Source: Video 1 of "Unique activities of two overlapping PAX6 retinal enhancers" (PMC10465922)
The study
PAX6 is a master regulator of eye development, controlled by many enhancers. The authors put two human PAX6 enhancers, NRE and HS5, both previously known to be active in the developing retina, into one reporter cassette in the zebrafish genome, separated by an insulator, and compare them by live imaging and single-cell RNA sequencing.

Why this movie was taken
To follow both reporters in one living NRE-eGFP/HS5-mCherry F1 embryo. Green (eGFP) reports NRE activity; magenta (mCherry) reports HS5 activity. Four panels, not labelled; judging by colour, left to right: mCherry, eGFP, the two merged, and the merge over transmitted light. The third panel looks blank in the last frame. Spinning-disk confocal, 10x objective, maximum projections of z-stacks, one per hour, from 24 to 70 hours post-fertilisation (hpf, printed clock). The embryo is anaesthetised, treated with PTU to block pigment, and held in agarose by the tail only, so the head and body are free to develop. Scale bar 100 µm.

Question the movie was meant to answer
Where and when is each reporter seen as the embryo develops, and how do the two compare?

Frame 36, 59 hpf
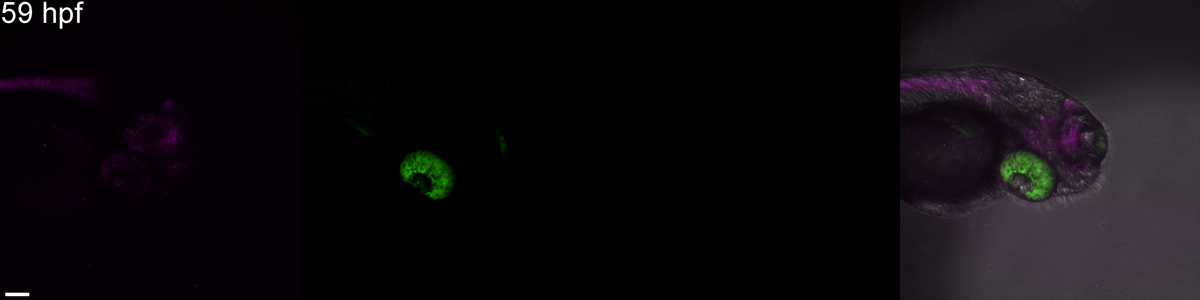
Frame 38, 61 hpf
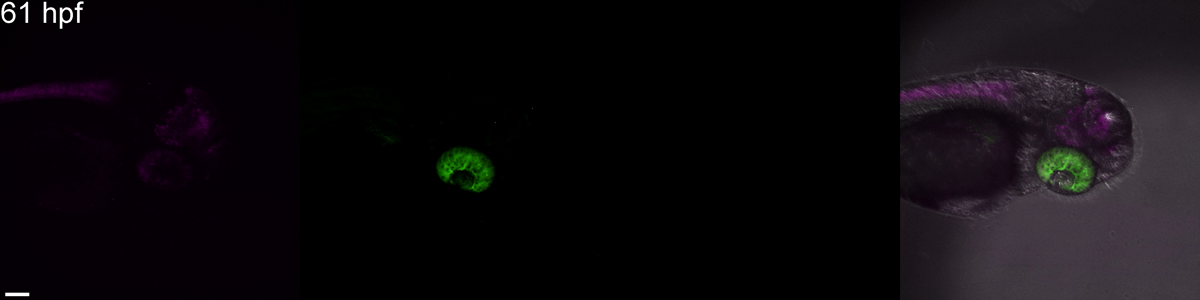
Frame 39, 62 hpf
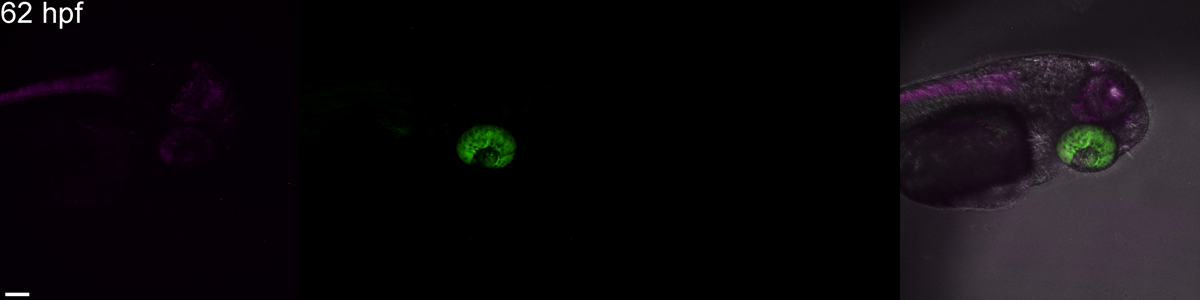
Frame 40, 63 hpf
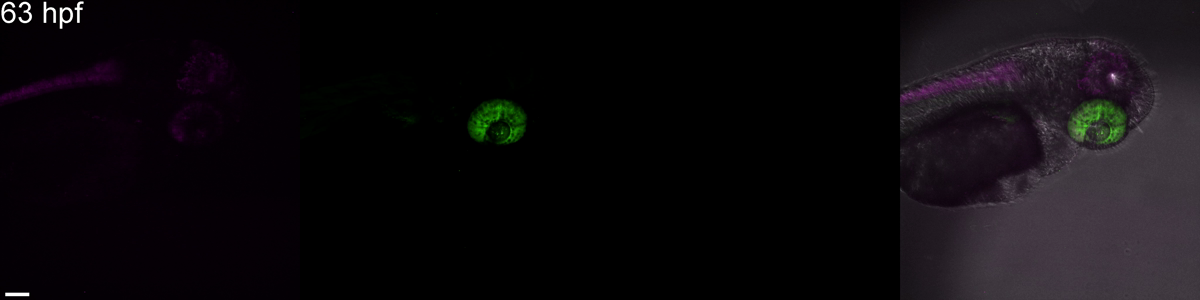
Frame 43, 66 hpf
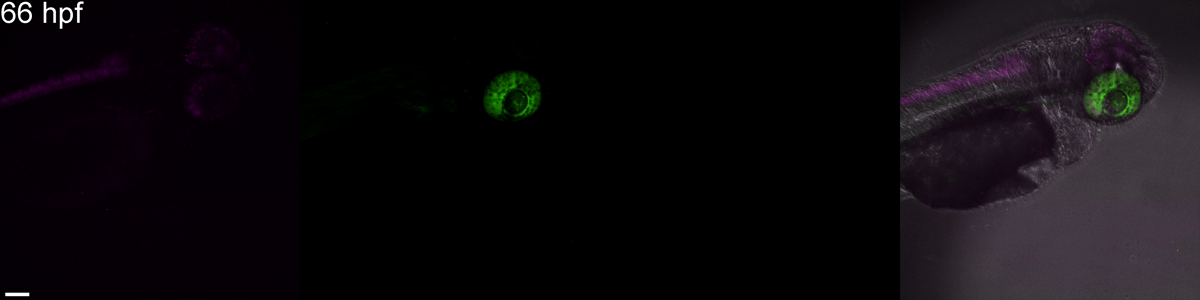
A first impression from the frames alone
NRE-eGFP line at the lens margin becomes an almost complete ring, a possible ciliary marginal zone domain. Frames: a bright eGFP edge beside the lens appears by about 59 hpf, survives the head turn at 60-63 hpf, and nearly encircles the lens by 70 hpf while nasal-dorsal and dorsal-temporal retina dims. Established: the ciliary marginal zone keeps Pax6-dependent stem cells at this rim. Inference: NRE may stay active in the stem-cell niche as it declines in maturing central retina. The main alternative is a longer optical path through the folded cup lip.

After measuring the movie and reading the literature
Green ring around lens matches reported stem-cell rim
In the one embryo filmed, a thin green line surrounds about three quarters of the lens late in the movie, but it comes into view largely as the head turns, and the paper's own sections already show this enhancer reporter in the stem-cell rim of the retina.

What cannot be tested comes first: this is one eye of one embryo, with no second movie, no uniform reporter and no optical sections, so the movie alone cannot tell marginal stem cells from a longer light path through the folded rim.

The line itself is seen. In 7 of 7 frames from 64 to 70 hpf, eGFP peaks at the lens margin at 69-76% of angles, against 0-24% at control radii, and the result survives other thresholds (51-82%). It is not complete: at 70 hpf two of eight sectors, lower temporal and dorsotemporal, have almost none. Its contrast is modest. Measured without bias, the rim is 1.36-1.51 times nearby retina, and only 1.14-1.26 times when the nearly dark ventral wall is left out. mCherry also shows a slight excess at the rim in most late frames.

The time course proposed by the first reader does not hold. Retina beside the lens was brightest at 47 hpf and that advantage had gone by 59 hpf. The ring comes into view as the head turns at 60-64 hpf, and total coverage is then flat. Dimming is real (mean 101 at 43 hpf to 54 at 70), but it affects the whole nasal side, not just the dorsal part; dorsotemporal retina dims little and lower temporal retina brightens.

The biological reading is likely right for the transgene and is already published in the source paper. Sections show strong NRE-eGFP in the distal ciliary marginal zone, PCNA-positive at 48 hpf and bright at 72 hpf. The eGFP transcript is enriched in the retinal stem-cell cluster, and the authors state and draw this conclusion. They also report the decline after 48 hpf, citing this video. The mouse version of the enhancer likewise retreats to the far margin.

Some evidence goes against equating the line with those cells: the 40x face-on view at 72 hpf shows a broader crescent set back from the lens, and fringes lie at the same radius in transmitted light. I put 70% on marginal-zone cells supplying most of the line, with optics sharpening it. Whether the signal is current enhancer activity or long-lived eGFP is untested; a reviewer raised this and the authors agreed.

Verdict: observation partly confirmed, interpretation partly supported, finding already in the source paper. A faster nasal than temporal fading is left over, but the paper's own nasal-temporal measurements at 72 hpf show no significant difference.

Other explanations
1. Longer optical path in the cup lip, or refraction at the lens edge. For: 10x maximum projection; transmitted fringes at the same radius nasally; weak mCherry excess at the rim; set-back crescent in Fig 2A. Against as sole cause: sections show CMZ enrichment without projecting through the lip. About 25% as main cause, 60% as contributor. Not separable in this movie.
2. View change creates the apparent emergence. For: coincides with the 60-64 hpf turn; total coverage flat in the 7 later frames; margin signal already present at 47 hpf. Against a pure view effect: the sector pattern still shifts after 64 hpf, though the head also keeps moving. About 80% for the emergence; compatible with the CMZ reading.
3. Stable eGFP from the earlier pan-retinal phase. A reviewer raised perdurance; the authors agreed and plan destabilised reporters. Against: eGFP mRNA in stem-cell cluster at 48 hpf. Untested at 60-70 hpf; about 20% as dominant.
4. Lens epithelium or skin signal. Lens interior is only about 30-50 and sections show no bright lens. About 5%.

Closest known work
Nearest: PMC10465922 (source, opened): same transgene and same rim domain, identified with PCNA and scRNA-seq; what is left over is only the unremarked hour-by-hour appearance in Video 1. PMC9065156 (opened): mouse alpha-enhancer (NRE) Cre/GFP is distal-high, silenced from the centre from E12, at the very periphery by E16, later in amacrine cells, nasal and temporal but not dorsal or ventral; same retreat to the margin, other species. PMC6925180 (opened): lamprey NRE in zebrafish retina at 24-72 hpf, mainly INL by 72 hpf; passages read do not describe a CMZ domain. PMC1564002 (opened): CMZ is a continuous annulus with high pax6a at its edge. PMC4852496 (opened): stem cells at the extreme rim, rx2 reporter. PMC3248410 (opened): HS5 in mouse optic cup. PMC5308899, PMC3554528: search listing only.

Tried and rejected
Automatic lens fits in a check locked onto 8 px in frames 43-47; redone in a check. The max/min ring test (78-90%) and max-based rim ratio (to 1.70) in a check are biased upward; replaced by checks. A check crashed; redone in a check. mCherry as path-length control only partly accepted (HS5 is not uniform, channel is dim). Blue-channel coincidence in the transmitted panel may include colour leakage. The dorsal-first fading idea failed the sector test.

